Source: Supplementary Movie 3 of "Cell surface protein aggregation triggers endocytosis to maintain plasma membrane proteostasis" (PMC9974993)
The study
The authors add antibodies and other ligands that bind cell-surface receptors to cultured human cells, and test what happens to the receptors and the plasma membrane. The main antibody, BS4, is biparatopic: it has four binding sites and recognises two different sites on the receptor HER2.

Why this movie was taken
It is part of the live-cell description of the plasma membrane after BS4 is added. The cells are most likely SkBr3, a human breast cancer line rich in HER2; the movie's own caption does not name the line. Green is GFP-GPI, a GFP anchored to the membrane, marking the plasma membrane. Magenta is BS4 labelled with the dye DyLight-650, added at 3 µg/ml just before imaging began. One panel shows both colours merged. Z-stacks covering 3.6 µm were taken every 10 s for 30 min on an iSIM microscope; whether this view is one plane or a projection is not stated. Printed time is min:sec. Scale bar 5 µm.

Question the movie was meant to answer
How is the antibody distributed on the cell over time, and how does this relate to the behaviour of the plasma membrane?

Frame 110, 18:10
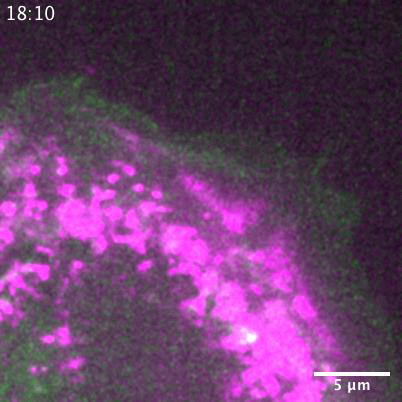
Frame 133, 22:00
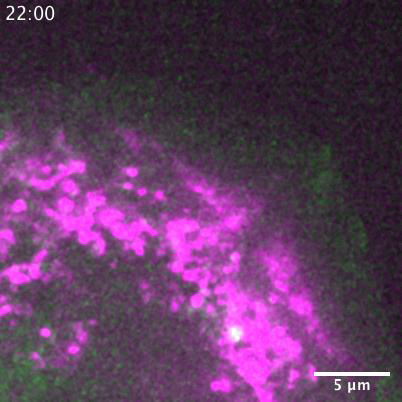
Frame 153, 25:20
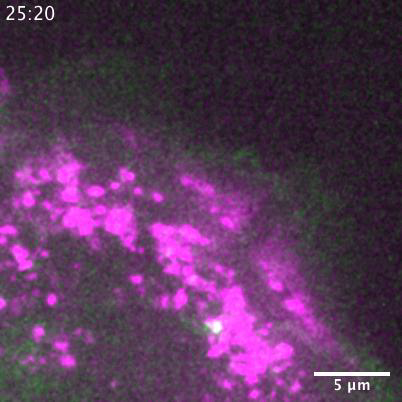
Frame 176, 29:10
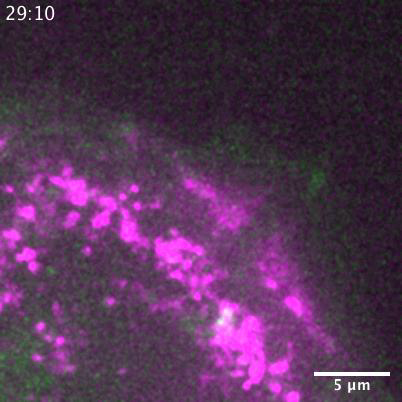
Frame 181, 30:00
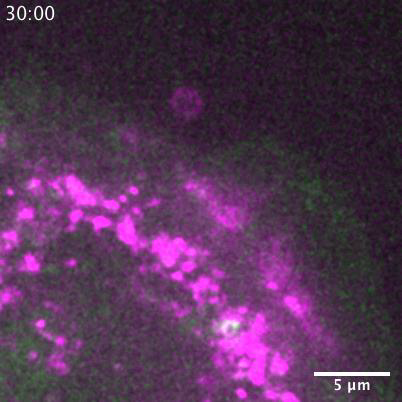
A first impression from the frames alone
A constellation of three or four small BS4 puncta keeps its pattern for about 15 minutes while neighbouring assemblies merge and split. Seen: a group of submicrometre puncta is recognisable from about 15:20 through 25:40, and two or three of its members to 30:00. It keeps roughly the same spacing and drifts only about 1 µm inward, while the masses beside it fuse into a band, split in two and fragment. Inference: these puncta are probably held to something the moving assemblies are not, such as adhesions or long-lived flat clathrin lattices on the ventral membrane. If so, crosslinked HER2 occupies at least two mechanically different pools less than 2 µm apart.

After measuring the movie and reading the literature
Antibody spots persist, but anchoring is not shown
In one cell a few antibody spots near the edge can each be followed for 11 to 16 minutes, but the group gains and loses members and drifts inward, so the movie does not show that the spots are pinned in place.

The decisive tests cannot be run on this file: it has no depth information, surface quench, or marker of clathrin, adhesions or endosomes. Whether these antibody spots are ventral, dorsal or internal is untested.

What is seen, in one group in one cell, is that three of four spots persist. Q is unbroken from 13:50 to 30:00, R is clean from about 17:10 and S from about 18:50. The fourth, P, is lost at about 23:00, and S comes out of the neighbouring mass. The pattern is therefore not the same set of spots throughout. Distances are loose; Q-R varies between 0.90 and 1.75 um. Net inward travel is 0.9-1.6 um.

The anchoring idea is weakened. All three retained spots translate. Mean squared displacement grows with exponents of about 1.2 for Q, 1.0 for R and 0.76 for S; only S hints at restriction. Between 25:10 and 29:10 the trio moves inward 0.66-1.06 um and five of six band patches move 0.73-1.07 um.

Several results go the other way. Sideways, the patches move much more than the trio over the same period. Between 19:10 and 25:10 the trio moves 0.3 um or less per three minutes, while 10 of 12 patch measurements are at least 0.39 um. Q is among the two longest of 27 long tracks and takes the smallest steps. Displacements within the trio correlate only modestly. Patch matching on clipped, reshaping masses is rough, so these comparisons bear limited weight in either direction.

The group is not unusually rigid. Nine other close pairs in the same cell have a median distance scatter of 0.16 um, against 0.15-0.23 for the four focal pairs. Two of two other cells (Movies 1 and 6) give similar scatter, but over about 6-9 min, not 15, and only surviving tracks are counted.

The most economical reading, inferred, is slow endocytic vesicles near the cell edge. The paper labels similar spots as membrane-proximal vesicles, uptake is advanced by 10 min, and spots remain after ruffles collapse in Movie 6. A published model has young macropinosomes trapped in cortical actin. Surface aggregates on slowly flowing cortex are a serious alternative, since crosslinked HER2 loses mobility. A temporary tether remains possible but improbable.

The source paper shows the spots; I found no measurement of their persistence in the parts read. What is left as new is a description of three slow spots in one cell. Two mechanically separate HER2 pools are not supported.

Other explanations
1. Surface HER2-BS4 aggregates carried by slow cortical flow (about 28%). For: inward drift; crosslinked HER2 loses mobility. Against: uptake well advanced by 10 min. Not excluded.
2. Tether to adhesions or flat clathrin lattices (about 10%). For: quiet spell, Q's small steps, S's sublinear MSD. Against: net 0.9-1.6 um translation of 3 of 3 retained puncta, one member lost, one arriving from the mass, changing distances. Uptake of BS4 is insensitive to AP180ct and dynamin mutants in the source, which does not rule out capture in lattices; a study of an anti-HER2 tetravalent antibody of the same arms reports clathrin and dynamin dependence, which counts the other way.
3. Selection and display (about 7% alone, contributes in any case): well-separated spots picked by eye look like a pattern, while clipped masses (5.5% of red pixels at ceiling, frame 93) seem to fuse and split.
4. Repeated frames or stage artefact: rejected; no duplicate frames (minimum difference 7.8 grey levels), drift small.

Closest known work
PMC9974993 (opened, source, nearest): same antibody, cell and spots, described as vesicles; spots not tracked.
PMC8590015 (opened): model that newly sealed macropinosomes are enmeshed in actin and trapped near the membrane before moving in; other cells and cargo.
PMC8217238 (opened): biparatopic binders immobilise HER2 by FRAP and single-molecule tracking over seconds; not spot motion over minutes.
PMC7551206 (opened): tetravalent biparatopic anti-HER2, rapid uptake, clathrin and dynamin dependent; no spot tracking in passages read.
PMC5511353 (opened): clathrin plaques, linked with adhesion and actin, capture LPAR1 and EGFR; HER2 with BS4 not tested in passages read.
PMC8213836 and PMC10011572 (openings only): HER2 clustering by biparatopic antibodies.
Left as new: only the measured persistence and drift of three spots in one cell.

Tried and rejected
Debris inside the Movie 3 frame as drift reference: too faint, centroid wandered several px; Movie 2 speck used instead. P track after frame 139 jumped onto R and was discarded. Patch chains on the band: correlations as low as 0.58, saturated and reshaping, so rough. A green rim in averaged puncta: possible clipping or compression effect, not used. Brightness changes: display clipped, no claim. Movie 4's 3D view: too coarse to assign these puncta to a height.

